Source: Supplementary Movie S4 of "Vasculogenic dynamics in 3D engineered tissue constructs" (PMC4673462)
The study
The authors seed human umbilical vein endothelial cells (HUVECs) together with human dermal fibroblasts, in fibrin, on porous PLLA/PLGA scaffolds, and follow the endothelial cells by live confocal imaging and image analysis.

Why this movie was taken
It follows individual endothelial cells using a mixture of HUVECs expressing either GFP (green) or RFP (red), so that neighbouring cells can be told apart. The colours mark cells, not a signalling activity. Fibroblasts are part of the culture, but no label for them is described for this movie. No drug treatment is mentioned. Single panel; the paper's time-lapse z-stacks were projected to 2D. The printed clock runs from 0 to 47 h, marked "+5 days", most likely days after seeding. The methods give 1 frame per hour, but the file has more frames than that, some repeated, so the interval here is uncertain. Scale bar 100 µm.

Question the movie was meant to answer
How do individual endothelial cells move, and do they keep or change their positions relative to their neighbours over time?

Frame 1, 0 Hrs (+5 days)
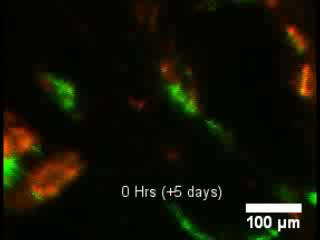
Two cell types are building a vessel network here. HUVECs supply the endothelium, while dermal fibroblasts, for which no label is described, support them. In cultures like this, fibroblasts typically secrete matrix and angiogenic factors, and endothelial cells spread, adhere through VE-cadherin junctions, join into cords and may hollow out lumens. The fibrin gives them a matrix to invade, and the porous scaffold probably steers where they line up. Because GFP and RFP mark different HUVECs, a boundary between the labels is a boundary between cells or groups of cells. The movie can therefore test whether neighbours stay together, slide past one another or swap places.

At day 5 the endothelial cells have already assembled into short, incomplete multicellular segments. In the central strand, a GFP segment about 65 µm long abuts RFP cells and lines up with a fainter GFP segment beyond it, as expected of an early cord. Elsewhere, a slender GFP strand curves, perhaps along a pore wall. Thicker, mostly RFP groups lie beside a GFP cell or clump; one, about 95 µm long, has a brighter rim and dimmer middle, which might be an early lumen, but a projection cannot establish that. The dark gaps probably hold fibrin, scaffold and unseen fibroblasts, and a single frame cannot show movement.

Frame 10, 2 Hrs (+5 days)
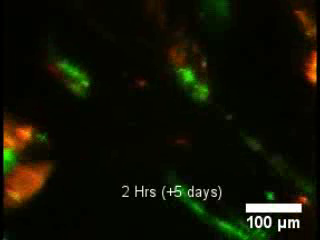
The endothelial cells mostly hold their neighbours over these two hours, while at least one RFP group rearranges. In the central strand, the RFP cells remain against the same end of the GFP segment although both have shifted by roughly 35 µm. Several separated cells shift in broadly the same direction, so much of this is probably movement of the whole construct or stage rather than crawling.

The large RFP group breaks from that pattern: it moves the other way, tapers, and ends up beneath its GFP neighbour instead of beside it, a relative shift of roughly 60 µm. Collective migration, traction on the fibrin or movement in depth could explain this. Its dim middle has become less distinct, weakening the lumen suggestion.

The central GFP segment now has two lobes, perhaps two cells or one cell changing shape. The GFP piece beyond it has faded, but faint signal now traces a longer path in line with it. Cells may be stretching along a shared track, or that path may have come into the imaged depth.

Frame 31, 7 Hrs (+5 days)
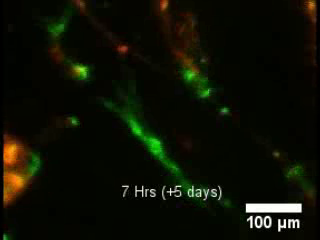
Individual endothelial cells are now clearly migrating through a partly stable network. The slender GFP strand travels steadily along its own axis: its leading end advances about 185 µm in 5 h, its rear also moves up, and the front now splays into fine processes. The central GFP segment barely shifts and keeps its RFP neighbours, so construct drift cannot explain this. Actin-driven protrusion, integrin grip and rear contraction probably power it, though the frames do not show whether the strand is one cell or several.

A small GFP body, a cell or a fragment, runs along the faint track toward the central segment at nearly 40 µm/h from about 5 h, supporting the shared-path idea.

Neighbours do rearrange in the compact GFP–RFP group: GFP signal extends away from about 5 h, leaving RFP between two GFP regions. One GFP cell may be stretching past an RFP cell, or two may be parting.

The large RFP group stays drawn back after its earlier shift, extends only slightly by 5 h, and by 6–7 h closes with the upper RFP cells into one rounded mass. RFP signal mixes with the GFP neighbour between them from 3 h, and GFP appears on the mass's outer flank at 6 h, so cells here are probably sliding over one another.

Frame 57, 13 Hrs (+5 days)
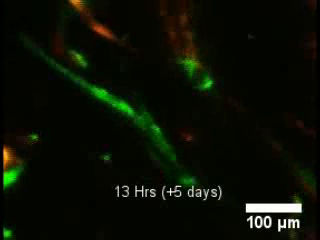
The slender GFP strand keeps invading and has settled on one direction. At 7 h its front was splayed, but by 9 h one process leads and the side branches fade; the tip advances about 180 µm in 6 h. Its bright bodies move up too, but the rear lags, so the strand lengthens from roughly 270 to 400 µm. Probably the leading process grips the fibrin or a scaffold edge and pulls, while rear adhesions release slowly; two cells separating is also possible.

The central GFP segment stays with its RFP neighbours. It sends a thin process toward the migrating cells at 9–10 h and withdraws it by 11 h, as if probing without forming a stable contact.

The edge group's RFP cells retreat beyond the view, their visible area falling by roughly four-fifths from 7 to 12 h. GFP signal meanwhile moves from their outer flank to beneath them, so neighbours are probably rearranging, though cells crossing the edge of the view could look similar.

Correcting my shared-path idea, the small GFP body, if tracked correctly, left that track and crossed the strand in projection, perhaps at another depth.

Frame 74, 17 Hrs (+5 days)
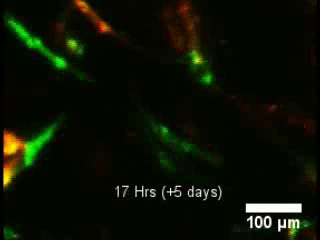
The long GFP strand breaks into at least two parts, so neighbours that travelled in line have parted. Its connection thins and a gap opens at about 15 h. The front part keeps migrating: its rear bright body advances about 140 µm in 4 h and catches up with the leading process, trailing a thin tail. The rear part stays back and splays into branches pointing the other way. This favours my earlier alternative of separating cells over slow rear release, with opposed traction probably breaking a weak junction, though loss of a thin bridge within one cell cannot be excluded.

In the edge group, a GFP cell pushes out a tapered protrusion whose tip advances about 110 µm. Its body follows, moving from below the RFP-rich cells to beside them while still touching them in projection: a change of position without visible loss of contact, perhaps an early sprout.

The central GFP segment keeps its RFP neighbours, so anchored and motile cells coexist.

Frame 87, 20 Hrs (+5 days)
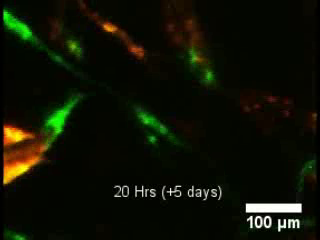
The edge group now behaves like a sprout with a leader and followers. The GFP cell's body rounds up by 19 h while a thin tail still joins it to the RFP-rich cells, then re-elongates by 20 h. Over 3 h its body moves about 75 µm and its tip about 50 µm, and the RFP-rich cells extend roughly 40 µm behind it. Probably the front anchors, the cell contracts onto it, and junctional pull or a shared track in the fibrin brings the neighbours along.

The split GFP strand partly reverses its separation. The rear part shifts about 50 µm toward the front part, withdraws its opposite end, and faint signal bridges the gap again. This weakens my opposed-traction explanation: the rear cell was probably lagging, with a thin tether or the same path between them.

An RFP cord also advances about 70 µm, its body following an earlier thin process. The central GFP segment remains anchored.

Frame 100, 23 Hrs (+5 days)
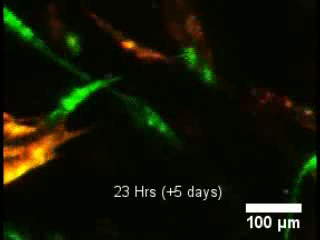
The leading GFP cell of the sprout extends first and moves its body second. Its tip jumps roughly 70 µm by 21 h, crosses the path of the split GFP strand, then nearly stalls, while the body advances about 45 µm and its rear thins by 23 h. This fits front anchorage followed by contraction. The RFP-rich followers still touch its tail in projection, but from 21 h they push out a pointed process of their own beside it. They are therefore probably crawling actively, which weakens my suggestion that junctional pull brings them along.

The two parts of the strand again lie almost end to end through the crossing, though a projection cannot show whether they have rejoined.

The RFP cord advances about 45 µm, briefly forks at 22 h, then narrows to one process that meets a thin extension from the anchored central GFP segment: a possible new connection. At the opposite edge, a curved GFP process lengthens by roughly 90 µm.

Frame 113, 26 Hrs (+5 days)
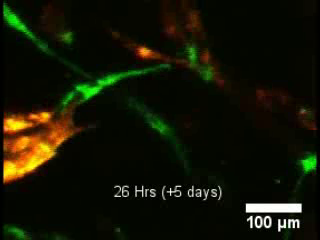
The leading GFP cell of the sprout heads for the anchored central segment in one burst. Its tip, nearly stalled until 24 h, jumps roughly 60 µm by 25 h and about 90 µm in all. The body follows by only about 35 µm, so the cell stretches and its rear thins into strands, as if the front has gripped before the rear releases. The RFP-rich followers shorten most of their pointed process by 24 h, but their edge advances about 30 µm along the leader's tail: probably a shift from independent exploration to following its path or contact.

The RFP cord's process shortens at 24 h, then re-extends and overlaps the central GFP segment by 26 h. The contact suggested at 23 h was therefore transient; this one looks firmer, though depth is unresolved. An RFP neighbour of the central segment also slides down its flank from 24 h and by 26 h reaches past the lower GFP lobe, so the anchored cells are being passed.

The split strand's rear part sends a bent process roughly 40–50 µm away from the front part, and its end at the crossing withdraws, making rejoining less likely. At the opposite edge, the curved GFP cell rounds up by 24 h, leaving a faint thread.

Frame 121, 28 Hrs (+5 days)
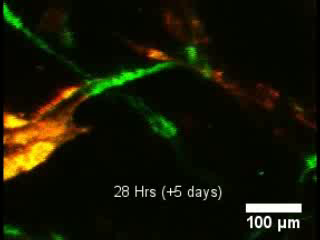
The leading GFP cell of the sprout finishes its stride: its tip gains only about 10 µm and meets the RFP cord's process beside the central segment in projection, while its rear releases and moves up roughly 50 µm. The thin rear strands largely disappear and the cell becomes a straight, compact rod, as expected if contractility pulls the body onto a gripped front.

The RFP-rich followers immediately fill the vacated track. One bright, elongated cell or process advances about 25 µm by 27 h, then about 45 µm by 28 h, and a second process converges beside it on the leader's tail. This supports contact- or path-guided following, and leader and followers keep their order. GFP and RFP cells now form an almost continuous bridge from the edge group to the central segment, though depth is unresolved and a lumen is not evident.

At the central segment, the RFP neighbour that slid down the flank clears the lower GFP lobe by 28 h and stretches along the RFP path beyond, so neighbours change there too. The split strand's rear part shortens its bent process and thickens, suggesting a pause.

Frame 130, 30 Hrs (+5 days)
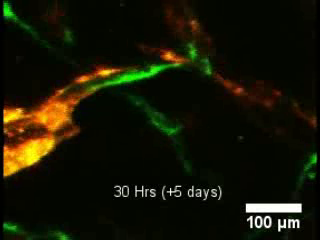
The sprout's order begins to loosen: the slender RFP follower climbs alongside the GFP leader instead of queuing behind it. Its bright body advances about 35 µm by 29 h and another 45 µm by 30 h, while the leader's tip gains only about 20 µm and its rear thins again. The follower probably crawls along the leader's surface or shared track. In other angiogenic sprouts, endothelial cells overtake one another even at the tip (PMC6594931), but here the leader remains ahead, so no swap has occurred.

Behind them, an RFP-rich cell body gathers into a compact neck and parts from the lower cells, leaving a dim gap. That gap could be separation or an early cavity; separation fits the movement better.

At the central segment, the RFP cord's body moves up nearly 30 µm and its tail shortens, reinforcing the junction. The split strand's front part still trails a thin thread to the sprout's flank, but the thread dims by about half after 29 h, so it is probably thinning or leaving focus. The rear part sends out a process about 75 µm long, so its pause was brief.

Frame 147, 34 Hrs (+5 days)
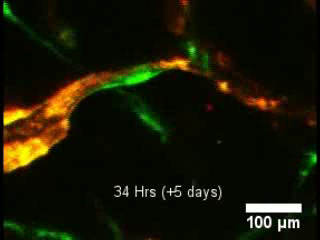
The sprout now changes its leader: the RFP follower overtakes the GFP cell and takes the front position. Its bright body draws level at about 31 h, passes the GFP body by 32 h and reaches the central segment by 34 h, advancing roughly 120 µm. Meanwhile the GFP cell rounds and backs up about 20 µm by 32 h, then re-elongates as its tip withdraws. Probably it loses front grip while the RFP cell crawls along its surface or track. What drives such exchanges is disputed: in other sprouts VEGF-receptor levels biased tip position through Notch in one study, while overtaking was unaffected by added VEGF or Dll4–Notch inhibition in another (reviewed in PMC4654812). Neither is tested here.

The RFP cord's bright body likewise passes the anchored GFP lobes and continues about 115 µm along the RFP path beyond. The junction therefore acts as a route, with the overtaking cell filling the vacated place.

Behind, RFP cells extend along the arch, and their edge again joins the neck to the lower cells, weakening my separation reading; the dim interior remains ambiguous. The split strand's rear part withdraws its recent process by about 70 µm.

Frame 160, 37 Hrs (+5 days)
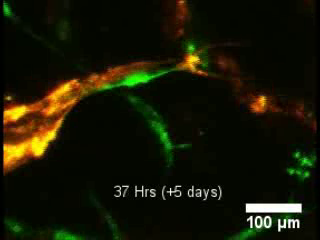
The new RFP leader stops at the central segment and begins exploring from there. Its body advances about 30 µm, mostly by 35 h, becomes compact against the anchored GFP lobes, and sends out short forked processes, then a thin one roughly 80 µm long by 37 h. The overtaken GFP cell re-extends its tip about 30 µm to reach it by 35 h, while its body stays put. The exchanged order therefore holds, probably because both cells have gripped again.

Beyond the junction, the RFP cord's body catches up by 35 h with the RFP cell that passed the lobes before it, and the pair becomes compact by 37 h: a pause, with no division seen.

At the sprout's base, RFP cells smooth the shoulder into a continuous tapered edge. The dim interior persists between bright borders, compatible with a lumen or with parallel cords.

The split strand's rear part lengthens again by about 45 µm and adds a side branch. The GFP cell that had rounded up at the opposite edge breaks into rounded fragments by 36 h, probably apoptosis.

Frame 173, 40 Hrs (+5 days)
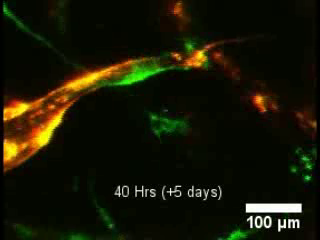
The RFP followers advance along the sprout and take over track that the new RFP leader is giving up. Their bright upper body moves about 40 µm by 40 h, and its front slides past the GFP cell, reaching well over it by 39 h. Meanwhile the RFP strand leading to the leader breaks into beads at 38–39 h and mostly clears, probably a stretched tail pinching off as rear adhesions fail. The overtaken GFP cell barely moves but broadens, so RFP cells have now passed it twice: neighbours exchange order while the cord stays continuous.

At the junction, the leader holds its place, withdraws its lower fork and lengthens its thin upper process by about 50 µm, apparently selecting one direction.

The split strand's rear part loses both ends, contracting from about 150 to 80 µm and turning toward the side of its branch. The front part's trailing thread, faint at 37 h, strengthens and still reaches the sprout's flank in projection, so this is an old path rather than a new contact. At the base, the dim interior persists but holds RFP specks, so a lumen remains unproven. The fragmented cell does not recover, supporting death.

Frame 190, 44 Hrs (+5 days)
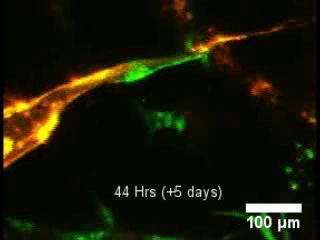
The RFP leader commits to the one direction it had selected and begins to leave the junction. Its bright body flows into the upper process by 41 h, and the process then thickens while its tip gains roughly 60 µm. The rear still touches the anchored GFP lobes, so the cell stretches: probably front grip precedes rear release, as in the earlier GFP leader.

The overtaken GFP cell follows by process rather than body. Its body rounds up by 41 h, then its front arm strengthens and reaches about 40 µm further, to just beneath the leader's rear. The cord behind straightens by 44 h, suggesting tension along connected cells, and the new order holds.

The split strand's front part finally releases its long trailing thread: the end frees from the sprout's flank and recoils about 60 µm by 42 h, and the rest leaves view by 44 h. The thread had probably been held there or lay in a shared track, and its release completes the separation. Below, new GFP processes enter from 43 h. The rear part remains contracted, and the dead cell's fragments disperse.

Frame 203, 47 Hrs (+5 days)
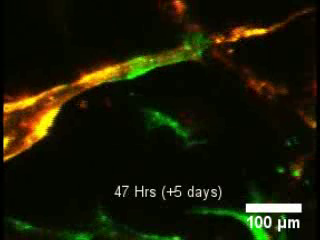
The RFP leader now leaves the junction by hauling its body after its gripped front. The bright body advances about 60 µm at a fairly steady pace, while the rear thins into beads and by 47 h barely touches the anchored GFP lobes in projection. This supports front grip before rear release.

The overtaken GFP cell takes the vacated stretch by spreading. Its body moves little, but its narrow front arm broadens into a dimmer GFP sheath mixed with RFP, perhaps wrapping RFP neighbours or flattening into a vessel wall; no lumen is resolved. Behind it, the RFP follower gathers into one body, and the sprout's neck narrows while its base keeps a dim interior.

The split strand's rear part re-extends from about 80 to 115 µm, so its contraction was a pause. Below, one GFP process gains roughly 45 µm and a separate GFP cord becomes more continuous.

Overall, the sprout persists while cells within it exchange order and leaders depart; neighbours are not fixed.

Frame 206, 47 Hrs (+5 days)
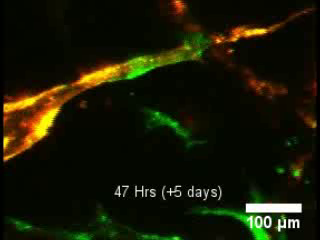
The endothelial cells show no resolvable movement here. The clock stays at 47 h and every body, process and contact keeps its place, so this is most likely the last time point shown again, not a network that has come to rest. The slight softening of the faint RFP cord beyond the junction is video compression, not retraction.

The final arrangement therefore stands as described. The departing RFP leader remains stretched ahead of the anchored GFP lobes, with only a beaded rear near them. The overtaken GFP cell fills the stretch behind, and the RFP followers form the neck and base. Because the leader was still advancing up to 47 h, this order is probably one more passing state. The movie ends without showing whether its last contact breaks, or whether the dim interior at the base becomes a lumen.

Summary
HUVECs, in fibrin with unseen fibroblasts, build a multicellular cord while individual cells crawl through it. At 0 h they form short, disconnected segments. By 7–17 h a slender GFP strand migrates and splits, while the GFP segment at the centre stays comparatively anchored. The strand's front part moves off, trailing a thread that releases only at about 42 h; its rear part stays, lengthening and contracting. The edge group's RFP cells retreat by 12 h. From about 13 h a GFP cell leaves this group and leads a sprout, apparently gripping at its front before its rear releases. RFP cells return and follow, and by 28 h an almost continuous bridge reaches the anchored segment. An RFP follower overtakes the GFP leader at 31–34 h, pauses at the junction, then moves off along one process at 40–47 h. The overtaken GFP cell and other RFP cells fill the stretch behind it, so the cord persists. Thin contacts elsewhere form and retract, and one GFP cell fragments by 36 h. Adhesion, traction and shared tracks probably explain this, but no molecule was measured. A lumen remains unproven.

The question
Endothelial cells move individually, in bursts of extension and body movement with pauses, and many change neighbours. The movie answers this partly. The clearest evidence is the sprout: at 28 h the GFP cell leads with RFP followers behind, at 34–37 h an RFP cell sits ahead at the junction, and by 47 h that cell has almost left it. Such overtaking is also reported in mouse aortic sprouts (PMC6594931). Some neighbours persist: the central GFP segment keeps RFP neighbours through 17 h, though RFP cells slide past it from 24 h. Limits are projection, which hides depth and true contact, same-label neighbours that cannot be separated, cells crossing the edge of the view, a drift step of nearly 30 µm in the first hour, hourly sampling, and a single field. Frequency cannot be judged.

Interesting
First, the central GFP segment stays, moving roughly 40 µm between 17 and 47 h, while three RFP cells pass it: a flank neighbour from 24 h, the RFP cord's cell at 31–34 h and the sprout's new leader at 40–47 h. It could be an anchor cell that keeps a branch point in place. Confidence is moderate, since its identity could change unseen. Ablating it, or imaging VE-cadherin and focal adhesions in 3D, would test this.

Second, the GFP leader rounds and backs up as it is overtaken (31–34 h), then spreads into a sheath by 47 h. This could be a switch from tip to wall-forming behaviour, or ordinary back-and-forth movement, since models produce overtaking without Notch signalling (PMC4654812). The overtaking is fairly certain; the switch is a guess. A Notch reporter, or mosaic Dll4 or VEGFR2 knockdown, would test it.

Third, the sprout's base keeps a dim interior between bright borders from about 30 to 47 h. It widens from roughly 40 to 65 µm and stays well above background, as thin walls over a cavity would look, or as dimmer cells between parallel cords. Confidence in a lumen is low. Optical sections with podocalyxin staining, or dextran perfusion, would separate these.

